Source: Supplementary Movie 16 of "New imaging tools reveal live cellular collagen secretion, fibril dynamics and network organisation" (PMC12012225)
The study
The authors fuse the fluorescent protein mNeonGreen to the collagen I alpha-2 chain (mNG-Col1α2) and use several microscopes to follow collagen inside cells and after its deposition outside them.

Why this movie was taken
It is one of a series on extracellular collagen. Human Saos-2 osteosarcoma cells, which also make their own type I collagen, were transfected with mNG-Col1α2 and cultured with ascorbic acid on fibronectin-coated glass. Single panel, single channel, greyscale with inverted contrast: darker means more mNG-Col1α2 signal. Cells and unlabelled collagen have no separate marker. Spinning disk confocal, 100x lens, one frame every 5 min; 133 frames would span about 11 h if none were dropped. No clock or scale bar is visible in the supplied frames; the scale of this crop is not certain.

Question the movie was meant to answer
How does deposited collagen behave over hours, and how is the labelled signal distributed in space and time?

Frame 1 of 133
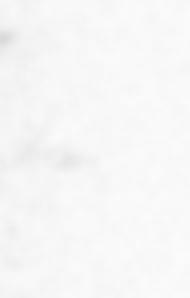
Saos-2 osteosarcoma cells build a type I collagen matrix around themselves, and at this moment this patch holds very little labelled collagen. Only a few faint, blurred mNG-Col1α2 patches stand out, one of them cut by the edge of the crop, and no fibril can be traced. They could be small deposits on the fibronectin coat, collagen inside or beneath a cell, or out-of-focus signal; a single frame cannot separate these. Unlabelled collagen made by the same cells would be invisible, so a blank area is not necessarily bare.

From other work, two α1 chains and one α2 chain fold into a triple helix in the ER, where ascorbate keeps the prolyl hydroxylases active and so stabilises the helix. Procollagen then passes through the Golgi and is secreted, proteases remove its propeptides, and the trimmed molecules assemble into fibrils. In cultured cells, fibronectin and integrins help decide where fibrils form, and actomyosin pulling can move or align them. Tagged chains probably co-assemble with endogenous ones, so labelling along a fibril need not be even.

Over the coming hours, the movie can test whether labelled collagen accumulates, elongates, is moved by cells or disappears.

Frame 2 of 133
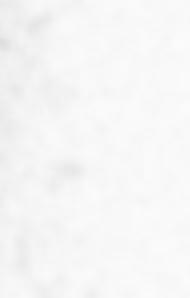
The labelled collagen here is partly mobile: within one 5-min interval, some faint mNG-Col1α2 patches have faded and others have appeared, while no fibril has formed. The central patch and the one cut by the crop edge probably persist. Both are displaced in roughly the same direction, so the cell or matrix may have been pulled, but stage drift would do the same. The diffuse patch beside the central one has largely faded, and weak new patches, some elongated, lie along the same side of the field, leaving the opposite side nearly empty.

Turnover this fast fits collagen in a cell's ER or secretory carriers, or a cell edge shifting over the glass, better than fibrils anchored to fibronectin. That one-sided distribution would also fit a cell at that margin, though no cell marker confirms it. The changes are close to background, and a small focus shift could explain them, so they are not yet evidence of secretion or deposition.

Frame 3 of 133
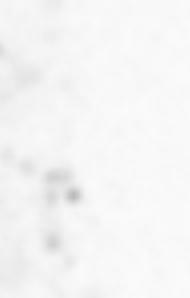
Labelled collagen has become concentrated into several compact puncta within 5 min, the first change here clearly above background. The central mNG-Col1α2 patch and its fainter companion probably persist and have strengthened. Two rounded spots, one of them now the strongest signal in the field, sit where there was almost none. The increase is local: patches elsewhere stay weak and the one cut by the crop edge has faded, so a uniform brightening is unlikely, although a focus shift could still favour objects at one height.

Separate round spots appearing this fast look more like collagen packed in membrane compartments than a growing fibril. They are probably secretory carriers or endolysosomes brought into the plane by traffic or by an advancing cell margin, and the still-empty opposite side fits such a margin. Newly secreted collagen captured on fibronectin remains possible. If these are deposits, they should stay put in later frames; carriers should move or vanish.

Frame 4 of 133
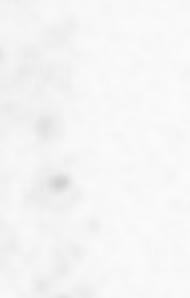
The labelled collagen has failed the stay-put test: both round mNG-Col1α2 puncta that appeared in the last interval are gone from their places 5 min later, which argues against stable deposits held on fibronectin. One compact spot remains, weaker than the former strongest punctum and close to where the central patch lay. It could be that patch condensed, the strongest punctum moved inward or a new arrival; 5-min sampling cannot tell, so the central patch's persistence in the earlier notes is less secure than stated.

A fainter, diffuse patch has appeared farther along the same side, where there was almost nothing. Because the spots did not shift together, sideways drift alone cannot explain this. Collagen is probably travelling in carriers or endolysosomes of a cell at this margin, although a focus change could hide fixed deposits. Loss of a punctum could also follow secretion, but no deposit or fibril marks such a release.

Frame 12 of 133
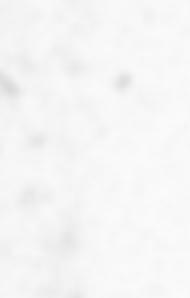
Labelled collagen is still being redistributed rather than built into a fibril over these 40 min, but one site held its signal longer than the fast turnover seen earlier. A compact mNG-Col1α2 patch stayed near its original place for about 20 min, changing shape and briefly sitting beside a second spot, then faded to a diffuse remnant displaced toward the signal-rich side. This qualifies my last note: not all of this signal is short-lived. A slow endolysosome, a retained ER or Golgi-derived compartment, or a weakly held deposit could each linger like this, and fading could mean dispersal, secretion or loss of focus.

Meanwhile a compact spot has appeared in the formerly sparse region, perhaps the one seen nearby 5 min earlier. The cell margin I proposed has therefore probably advanced, or never lay there. A short streak now meets the crop edge; a tubular carrier, a moving compartment or a fibril tip would all fit, and only persistence or elongation would favour the fibril.

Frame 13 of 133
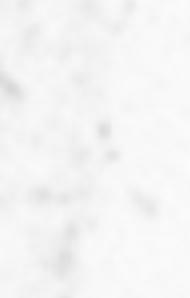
Labelled collagen shows two behaviours side by side over these 5 min: most of it is still turning over, while the streak at the crop edge has held its place and slant. That persistence passes the first test I set for a fibril tip. It reaches only slightly farther into the field, so movement is as likely as growth, and a tubular compartment could also last this long.

The compact mNG-Col1α2 spot in the sparse region has left its site, and two spots now lie nearer the centre. The stronger sits where a faint patch was already present, so the old spot may have travelled there or that patch may have gained signal. A new elongated patch has also appeared in the sparse region, further weakening my idea of a fixed cell margin there. It slants much like the streak, perhaps following a shared cytoskeletal or matrix direction, but two objects cannot establish alignment. Carrier traffic remains the likelier explanation for the mobile spots; no secretion event is resolved.

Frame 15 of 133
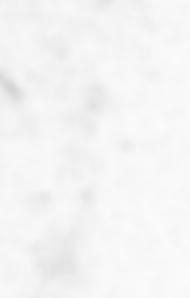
Labelled collagen at the crop-edge streak now behaves differently from the rest: after three intervals it is still in place, whereas nearly all the compact spots have rearranged within 10 min. The streak weakened and pulled slightly back toward the edge midway, then returned with the same slant and reach but a narrower outline. That fits a tethered object, perhaps a fibril end swaying or slipping in and out of focus, though a long-lived tubular compartment remains possible. It has not grown, so the slight extension in my last note was probably within this fluctuation.

Near the diffuse patch on the signal-rich side, a strong mNG-Col1α2 punctum appeared and vanished between these two time points. It left no compact deposit, while the broad patch beside it remained. A passing carrier or endolysosome is likeliest; release of soluble procollagen would also leave nothing fixed, so secretion is neither shown nor excluded. The slanted patch in the sparse region has gone too, removing the hint of shared alignment.

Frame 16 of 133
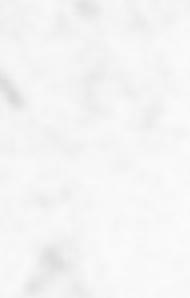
Labelled collagen at the crop-edge streak has now held its place through a fourth interval, about 20 min, while the compact spots around it have again dispersed or moved. The streak keeps its slant and stays narrow, with its tip only slightly displaced along the edge. That strengthens the case for a tethered object, probably a fibril end, but shows no clear elongation.

The central mNG-Col1α2 patch has thinned to a faint haze and the compact spot beyond it has gone, as expected of carriers or other mobile compartments rather than anchored deposits, though loss of focus would look similar. The long-lasting diffuse patch on the signal-rich side has instead become more compact near its original place, with weaker patches appearing beside it. Membrane compartments clustering there, perhaps endolysosomes or a Golgi-derived store, would explain this; a deposit coming into focus is an alternative. A single interval cannot show that it is gaining collagen.

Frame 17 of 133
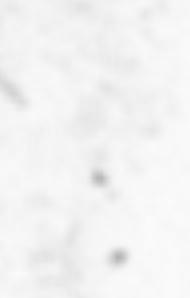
Labelled collagen has again become concentrated in two round, compact mNG-Col1α2 puncta, both where there was almost no signal 5 min ago: one near the centre, the other beyond the diffuse patch in the sparser region. They are the strongest signals in the field. The crop-edge streak keeps a similar strength, so a focus shift alone is an unlikely cause. Carriers or endolysosomes probably moved into the plane, though sudden capture of secreted collagen on fibronectin is possible; earlier puncta like these did not stay put.

The patch on the signal-rich side that had become compact has faded to weak haze, so its condensation in my last note was not the start of steady accumulation. Its contents may have dispersed or supplied the nearby punctum, but no path is visible.

The streak has now persisted for about 25 min. Its tip reaches slightly farther into the field, within its earlier fluctuation, so tethering is better supported than growth.

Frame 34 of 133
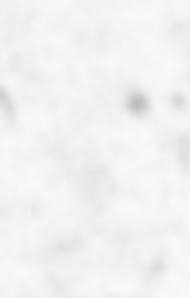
Labelled collagen in the crop-edge streak has now persisted for about 110 min without lengthening, so this is a lasting tethered object, probably the end of a fibril anchored beyond the crop. Its tip swings, and it now stands more steeply and reaches less far into the field than before. It also faded twice and recovered, which argues against degradation. Cell traction or bending of a free end could move it, but other signals weakened around the second fading, so focus probably contributed.

Both puncta from my last note were gone from their places within 5 min, again unlike anchored deposits. Other strong mNG-Col1α2 puncta then kept appearing in different parts of the patch with no consistent direction, so no single compartment can be followed at this sampling. That fits fast carriers: in the study's own quicker movies of Saos-2 cells, labelled carriers run along microtubules. The large punctum now present arrived within the last 10 min; 5 min ago a stronger one lay close by, so it has probably shifted or left best focus. Rod-like patches also came and went without joining into a fibril. Because the formerly sparse side now holds the strongest signals, my idea of a cell margin there should be dropped.

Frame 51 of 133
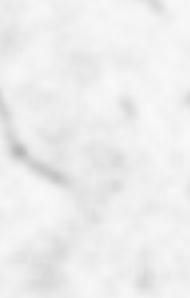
Labelled collagen now forms a recognisable fibril: over about 85 min the crop-edge streak has become a continuous bent strand roughly three times its former visible length. Its mNG-Col1α2 tip advanced steadily for about 45 min, turned and nearly paused, then pushed on along the new direction in the last 15 min. The shaft near the edge barely moved and the bend stayed roughly in place while the tip passed it. That favours collagen adding at or near the tip, probably guided by fibronectin or cell traction, although a flexible fibril sliding along a fixed path, or labelled chains coating an unlabelled one, would look similar. My earlier "tethered without growth" reading held only until about frame 34.

A strong punctum now sits at the bend; it could be a carrier near the fibril, a collagen-rich kink or an attachment site. The large punctum from my last note had gone within 15 min, and others kept appearing and vanishing without any visible delivery to the strand.

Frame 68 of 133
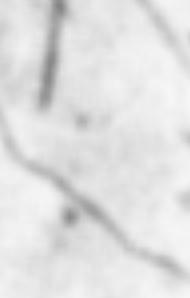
Labelled collagen is now being organised into several fibrils. The first advanced in bursts: its mNG-Col1α2 tip moved quickly for about 15 min, nearly paused while the curved shaft straightened, then pushed on and reached the opposite crop edge within about 70 min. During that second push a brighter stretch of the shaft kept roughly its place while the tip moved well beyond it. Collagen adding at or near the tip is therefore likelier than the whole fibril sliding, though growth along an unlabelled fibril would look the same. Later kinks in the shaft suggest a flexible strand under changing tension, probably from cell traction.

A second strand, absent 45 min ago, entered at another angle, lengthened rapidly for up to 30 min, then stopped while its end swung sideways and its signal strengthened. The other fibrils did not strengthen comparably, so lateral collagen addition is plausible, though better focus could contribute. A third strand, just a short stub before, advanced unevenly and now crosses its corner.

The punctum at the bend was gone within 5 min while the bend remained, favouring a carrier over a fixed kink or attachment. Most other puncta came and went near fibrils without visible delivery.

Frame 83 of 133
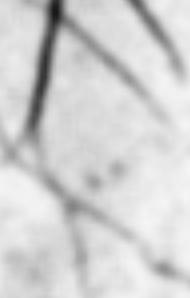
Labelled collagen fibrils are now joining into a branched network. The second strand, which had stopped, sent out a thin tip that met the first fibril within about 35 min. The first fibril then sharpened into a corner at the contact, as if under tension. A second thin link followed, so the strand is probably a bundle fraying at its end.

From a spur near its entry, a branch advanced fairly steadily over about 40 min; tip assembly or a fibril sliding out of the bundle would fit. In the last 25 min the second strand's mNG-Col1α2 signal rose strongly. The third strand strengthened too while its end bent into view, but the first fibril gained little along most of its length. Lateral addition or bundling is therefore likelier than focus alone.

One punctum behaved unlike the fast carriers: it kept its place beside the first fibril for about 45 min, in every frame. It was then gone within a single 5-min interval, just as a node appeared on the shaft next to it, and a descending branch grew from near that node within about 25 min. A docked compartment delivering its collagen, or a small deposit pulled onto the fibril, would fit. The transfer itself was not seen, so a coincidence remains possible.

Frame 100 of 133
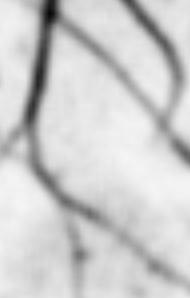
The labelled collagen network is being remodelled around its junctions. The second strand's thin link to the first fibril became a smooth curve within about 15 min, then thickened, so the strand now runs into the first fibril's distal part. The old segment between this junction and the crop-edge side has nearly faded, while the strand's other link has strengthened. Traction probably straightened and rerouted fibrils along a new load path, with bundling or collagen addition thickening it; focus loss could contribute to the fading.

The spur branch crossed the field within 15 min. The third strand then sent out a faint hooked extension, which strengthened and met that branch by the end. An overlap without bonding would look the same.

The second strand's mNG-Col1α2 signal has roughly levelled off. Most free puncta vanished within 15 min; one appeared beside the first fibril, followed by a spot on its shaft and then an elongated brighter stretch. Delivery is possible, but transfer was not resolved.

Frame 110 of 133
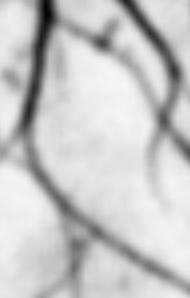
The labelled collagen network is being pulled and extended around a junction that holds. The spur branch stayed nearly straight for about 25 min, then bowed steadily toward the third strand, its bow more than doubling in the next 25 min while its two ends barely moved. Sideways cell traction probably displaced it. A strong mNG-Col1α2 node with a short side arm now marks the bowed stretch; it was absent 5 min ago, so it could be a passing carrier, a grip point or a new link. Because the branch's crossing with the third strand strengthened and stayed put, bonding or a shared anchor is now likelier than the chance overlap I allowed.

Beyond that crossing, a thin tail lengthened fairly steadily over about 35 min, probably the third strand continuing by tip assembly or sliding. The third strand also strengthened on its way to the crossing. In the last 20 min another faint fibril began beside the second strand, running down from near the spur branch's base.

The rerouted second strand straightened, and its faint distal part became stronger and more even after spots came and went along it. Collagen addition or bundling is plausible, though delivery remains unresolved. The descending branch gained a lasting oblique side link.

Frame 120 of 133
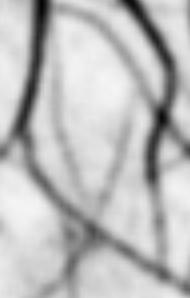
The labelled collagen network is filling its gaps with new fibrils, two of which grew in opposite directions toward and past each other. From the second strand's distal part, a thin mNG-Col1α2 fibril grew from a bump to a long spur within about 15 min, then advanced more slowly. It lines up with one leg of the descending branch, so that fibril probably continued across the strand. The faint fibril beside the second strand lengthened the other way for about 35 min and ended close to the spur's base. Tip assembly and sliding both remain possible.

The third strand's tail reached the second strand within about 35 min and straightened, as if tethered. Its proximal half had been strengthening slowly; in the last 10 min the signal there about doubled, first near the crossing and then farther along, with an abrupt end. A new fibril advancing along the existing one would explain that directional rise better than even collagen addition; the study describes such growth elsewhere in the same series.

The spur branch's node was gone within 5 min while the branch bowed further, so a lasting grip point there is unlikely; a passing carrier is likelier. The crossing held, strengthening the case for bonding or anchorage.

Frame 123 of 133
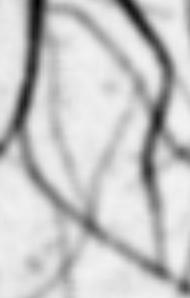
The labelled collagen network has gained a contact: the long spur's free end reached the spur branch within 5 min, and a brighter spot now marks where they meet. The spur therefore bridges the second strand's distal part and the branch, though an overlap without bonding would look the same. The spur branch kept nearly all of its bow, losing only about 6%, while the whole network shifted slightly together. Sideways traction has therefore not clearly eased; collective movement or drift explains most of the displacement. The branch's crossing with the third strand drew out along that strand without separating, which again favours bonding or a shared anchor.

The strengthened half of the third strand's tail has persisted, and its abrupt end became a taper reaching toward the second strand. That argues against an elongated carrier, and favours a second fibril advancing alongside or collagen spreading along it.

Strong mNG-Col1α2 puncta appeared on or beside the thin fibrils and descending branch, then went within 5–10 min, leaving those fibrils no stronger, so delivery is unsupported here. In the last 5 min the diffuse haze between fibrils fell by about a quarter while the thick strands held their signal. A labelled cell over this patch is probably thinning or withdrawing, although no cell marker confirms it.

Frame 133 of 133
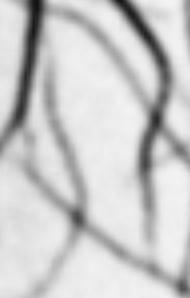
The labelled collagen fibrils are consolidating: two thin ones have merged into one stronger strand over about 50 min. The long spur and the fibril beside the second strand joined from their shared base upward. Their fork climbed quickly for about 20 min and nearly paused for about 15 min; then the spur's far end let go of the spur branch and its free arm swung across to its neighbour within 15 min. The arm was laid alongside rather than lost: the neighbour's upper part then about doubled in mNG-Col1α2 signal, and the merged shaft carries roughly the sum of the two. Bundling therefore explains the strengthening without new collagen. Lateral adhesion, with tension released at the freed end, probably drove this zippering.

The haze fell further in the first 5 min and free puncta almost ceased, while fibrils stayed sharp. The labelled cell has probably withdrawn from this patch, and zippering continued without visible carriers.

Other links loosened. The third strand's tail faded where it met the second strand within 15–20 min, although its proximal half and the neighbouring strand held, so detachment is likelier than focus loss. In the last 5 min the second strand's connection to its distal part fell to about half its signal and kinked, and the separate descending leg was absent. One frame cannot separate rupture, rerouting and focus loss there. The spur branch's crossing with the third strand still holds.

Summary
Saos-2 cells secrete procollagen, which is known from other work to be trimmed outside the cell and assembled into fibrils under fibronectin and integrin guidance (PMC2577133), with cell movements stretching and reshaping them (PMC6759523). For the first 2.75 h, this patch held mostly short-lived mNG-Col1α2 puncta, probably carriers or endolysosomes, and one streak that persisted from about 55 min without lengthening. Between about 2.75 and 4.2 h the streak became a bent fibril, its tip advancing in bursts, and it reached the opposite crop edge by about 5.4 h. Two further strands entered, and by 6.8 h branches had linked fibrils into a network. From then to about 8.3 h, one link thickened into a new main route while the neighbouring old segment faded. By 10 h thin fibrils were bridging gaps, two of them growing in opposite directions. At about 10.2 h the diffuse haze halved within 10 min and free puncta almost ceased while fibrils stayed sharp, so a labelled cell probably withdrew. In the last 50 min those two fibrils zippered into one strand while other links faded or kinked. Cell traction probably drove much of the bending, but no cell outline was visible.

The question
The movie answers partly. It shows clearly that labelled collagen went from sparse, mobile puncta (frames 1–34) to persistent fibrils (51–68) and then a branched network (83–133). Fibrils lengthened, bent, joined and thickened; some segments faded, while the crossing of the spur branch and third strand held from about frame 100 to the end. Signal was uneven, concentrated in a few thick strands and nodes and weak in thin links. The movie does not show how collagen reached the fibrils: no secretion was resolved, and the best candidate for delivery, a punctum that sat beside the first fibril for 45 min before a node appeared there, was not seen to transfer. In the first fibril a bright stretch of shaft stayed roughly in place as the tip advanced, which favours tip assembly over sliding; other fibrils remain undecided. Unlabelled collagen is invisible, fading could be focus loss, and this is one small crop. An overlapping crop of the same recording that runs longer (supplementary file 18) shows most of its fibrils missing or broken 5 min after this movie ends and gone by 10 min, so the loosened links may be the start of that loss; detachment and a plane change cannot be told apart.

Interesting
1. Two thin fibrils zippered from their shared base, and the last free arm swung across once its far end let go (frames 123–133). The merged shaft carried roughly the sum of the two signals, so fibrils can thicken by merging without new collagen. I am confident of the merging, less of adhesion as its cause. Super-resolution or correlative electron microscopy could count fibrils in the merged shaft.

2. Fibril tips advanced in bursts with pauses (frames 34–68). This could reflect pulses of traction or uneven collagen supply. The bursts are clear; their cause is not. Marks bleached on the shaft would test the hint of tip growth; blebbistatin and an actin marker would test traction.

3. One link thickened while the adjacent segment faded (frames 83–100). Tension may help decide which fibrils are kept; this is tentative. Laser-cutting one strand, z-stacks and a metalloproteinase inhibitor could separate unloading, focus loss and degradation.

